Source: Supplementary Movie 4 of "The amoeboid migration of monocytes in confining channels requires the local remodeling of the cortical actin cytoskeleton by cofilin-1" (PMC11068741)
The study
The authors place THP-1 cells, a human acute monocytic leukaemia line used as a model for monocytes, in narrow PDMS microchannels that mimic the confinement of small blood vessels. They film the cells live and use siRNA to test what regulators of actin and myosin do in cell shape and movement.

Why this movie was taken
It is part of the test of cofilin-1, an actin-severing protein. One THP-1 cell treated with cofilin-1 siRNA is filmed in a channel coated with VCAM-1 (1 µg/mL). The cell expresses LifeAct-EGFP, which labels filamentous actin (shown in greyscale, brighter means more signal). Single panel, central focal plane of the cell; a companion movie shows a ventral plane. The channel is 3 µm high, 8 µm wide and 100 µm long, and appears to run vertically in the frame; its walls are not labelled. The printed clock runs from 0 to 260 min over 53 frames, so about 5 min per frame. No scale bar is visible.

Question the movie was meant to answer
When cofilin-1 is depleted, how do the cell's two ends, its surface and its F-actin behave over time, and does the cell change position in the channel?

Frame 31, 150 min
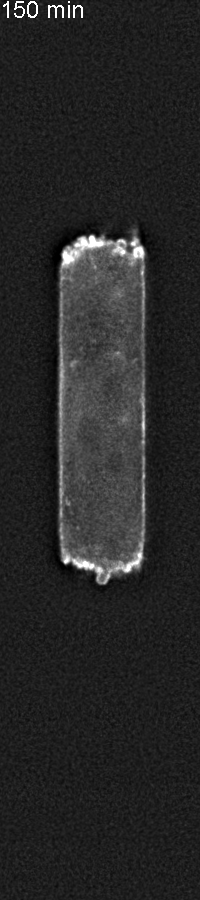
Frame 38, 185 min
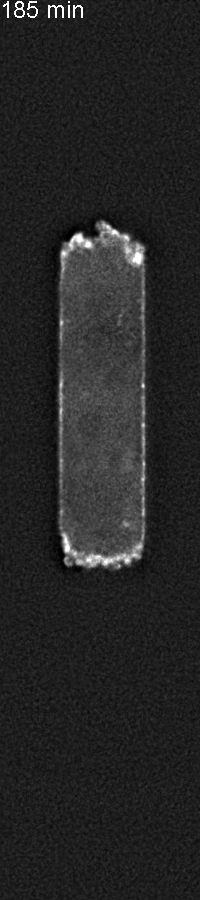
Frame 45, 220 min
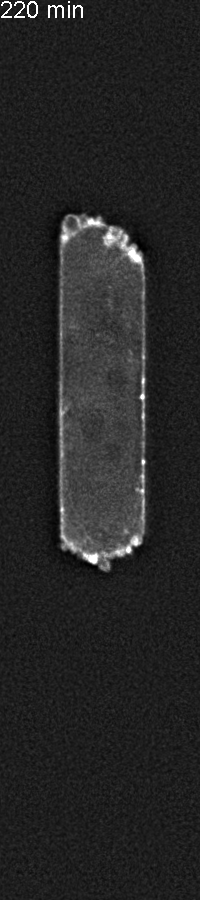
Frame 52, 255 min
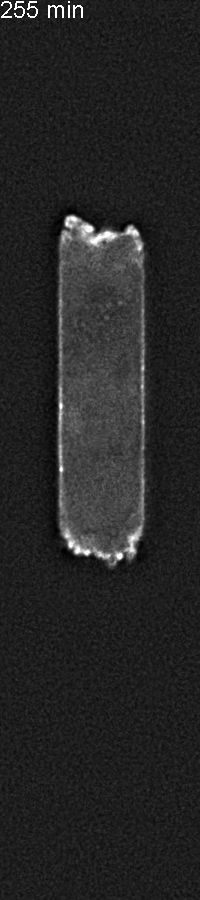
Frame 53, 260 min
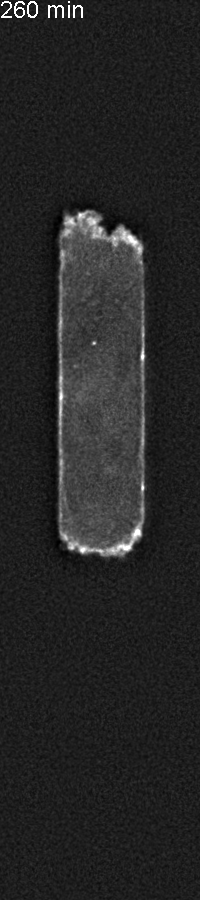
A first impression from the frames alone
An inner F-actin arc recurs behind the lower cap long after it was thought to have gone. Frames: a few foci lie inside this corner at 150 min, a strand runs obliquely there at 155 and 160 min, and a faint concave arc runs from that flank toward the middle at 170 min. Faint traces return at 190 min, at 205 min as a line parallel to the side cortex, and at 250 and 260 min. Note 8 said the strand was no longer distinct by 170 min, so this corrects it. Inference: the lower end may repeatedly keep or rebuild a second actin layer, either cortex left behind when membrane detached or a contractile arc bracing the end. With severing reduced, an abandoned cortex could persist unusually long. The main alternative is geometry: the line where the curved cap meets the channel roof or floor would project as an inset arc if light from those planes leaks into the central plane.

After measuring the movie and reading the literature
Brief inner actin strand, not a recurring arc
In one cofilin-depleted monocyte squeezed into a channel, one beaded actin strand about 3.4 µm long appeared inside a corner of the lower end and was traceable for about 20 minutes, but the claim that it kept coming back for the next hour and a half is not supported by measurement.

The deciding tests cannot be run on these files: no membrane marker, no roof plane, 5 min sampling, and one cofilin-siRNA cell. What follows is one episode in one cell.

The lower end is a ragged, F-actin-rich cap covered in small blebs. Inside its left corner, foci appear at 150 min and an oblique beaded strand is visible in 5 of 53 frames, 155 to 175 min. At 160 min it is about 3.4 µm long and peaks at 138 grey levels against 92 and 65 on its flanks. A template of its shape scores 51, 18 and 17 at 160, 165 and 175 min, and 8 or less in other frames; the mirrored corner never exceeds 13. A cap-excluding detector marks the same three frames. The strictest search passes 155 and 160 min only, and 155 min marginally, so the 20 min duration rests partly on the eye and the known position.

Recurrence until 260 min does not hold: 0 of 4 later frames scored exceeds ordinary wall-adjacent cytoplasm (p 0.28-0.81). Faint lines are visible by eye at some of these times, but a similar one is there at 75 min. The detector also misses the eye-visible arc at 170 min, so very faint arcs remain possible.

Identity is not settled. The strand leaves the side cortex at nearly the same place in four frames, with an outer cortex outside it, which suits cortex peeled or left behind at the corner. But it is no copy of an earlier cap: every sampled outline from frame 18 to 32 lay about 4.5 µm further down there. A new bundle is possible, without myosin evidence. Imaging was widefield with deconvolution. The floor edge is disfavoured, since ventral signal on the path is at background, but that also leaves a roof edge or fold open.

A cofilin effect is untested. The non-motile cell of Movie 3, with no siRNA stated, shows other beaded or curved inner actin near its lower end, though no clean equivalent.

The paper does not show or mention the strand: Figure 2 covers 0-60 min, and the text calls bleb dynamics qualitatively unchanged. Slow actin turnover after ADF plus cofilin-1 loss is known in melanoma blebs, and short-lived actin scars in Dictyostelium. What is left as new is a single inner strand of unknown identity. Roof-to-floor z-stacks at seconds intervals with a membrane dye, in several depleted and control cells, would decide it.

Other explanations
1. New internal or contractile bundle bracing the corner, about 25%. For: beaded, bright, oblique. Against: no evident flattening of the cap by eye, no myosin channel in this cell, seen once.
2. Roof contact edge or membrane fold blurred into the central plane, about 25%. For: widefield with deconvolution; the zone between strand and wall is brighter (92 vs 65), as a sloped overlying cortex would give; and no ventral match means that a roof structure is not contradicted. Against: the strand is sharp and beaded in the central plane. The roof was not filmed, so this is untested. A floor contact edge is disfavoured: the ventral cap edge at frame 33 lies near the central cap outline, not at the strand, and ventral signal along the path is at background (best 17.3, null 95th percentile 19.5).
3. Noise, compression or repeated frames, about 5% for 155-175 min. For the faint lines at 75, 190, 205, 250 and 260 min, noise or out-of-focus cortex is the preferred reading.

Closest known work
Nearest opened: PMC8253594 (passages; same group, melanoma). ADF plus cofilin-1 depletion gives abnormally long bleb necks, blebs that fail to retract and slow actin turnover. Same: less severing, longer-lived bleb actin. Differs: outward necks, mainly in the double knockdown; no inner strand in the passages read.
PMC6375592 (opened in passages; Dictyostelium): the actin scar, old cortex left when membrane detaches, which dissolves within seconds. Same: two actin layers. Differs: no cofilin loss, seconds rather than about 20 min.
Abstracts only: PMC12699424 (old cortex fully degraded as the new forms); PMC4678118 (ADF and CFL1 loss accumulates stress fibres).
Left as new: one inner strand of about 20 min in a confined cofilin-siRNA monocyte, identity unknown.

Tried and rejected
First ridge score over the end zones: contaminated by the bright cap, dropped. Cap-excluded version: still fires beside the cap, and at several ends in Movies 3 and 5, so it is not specific alone; it also fires once in this movie's lower right corner at frame 36, on a round spot. Ventral co-localisation that looked suggestive by eye: failed its null in frames 32-36 (p 0.05 to 0.33). Patch correlation: not diagnostic. Literature searches found no persistent inner actin arc in cofilin-depleted confined leukocytes; they cover titles and abstracts only.

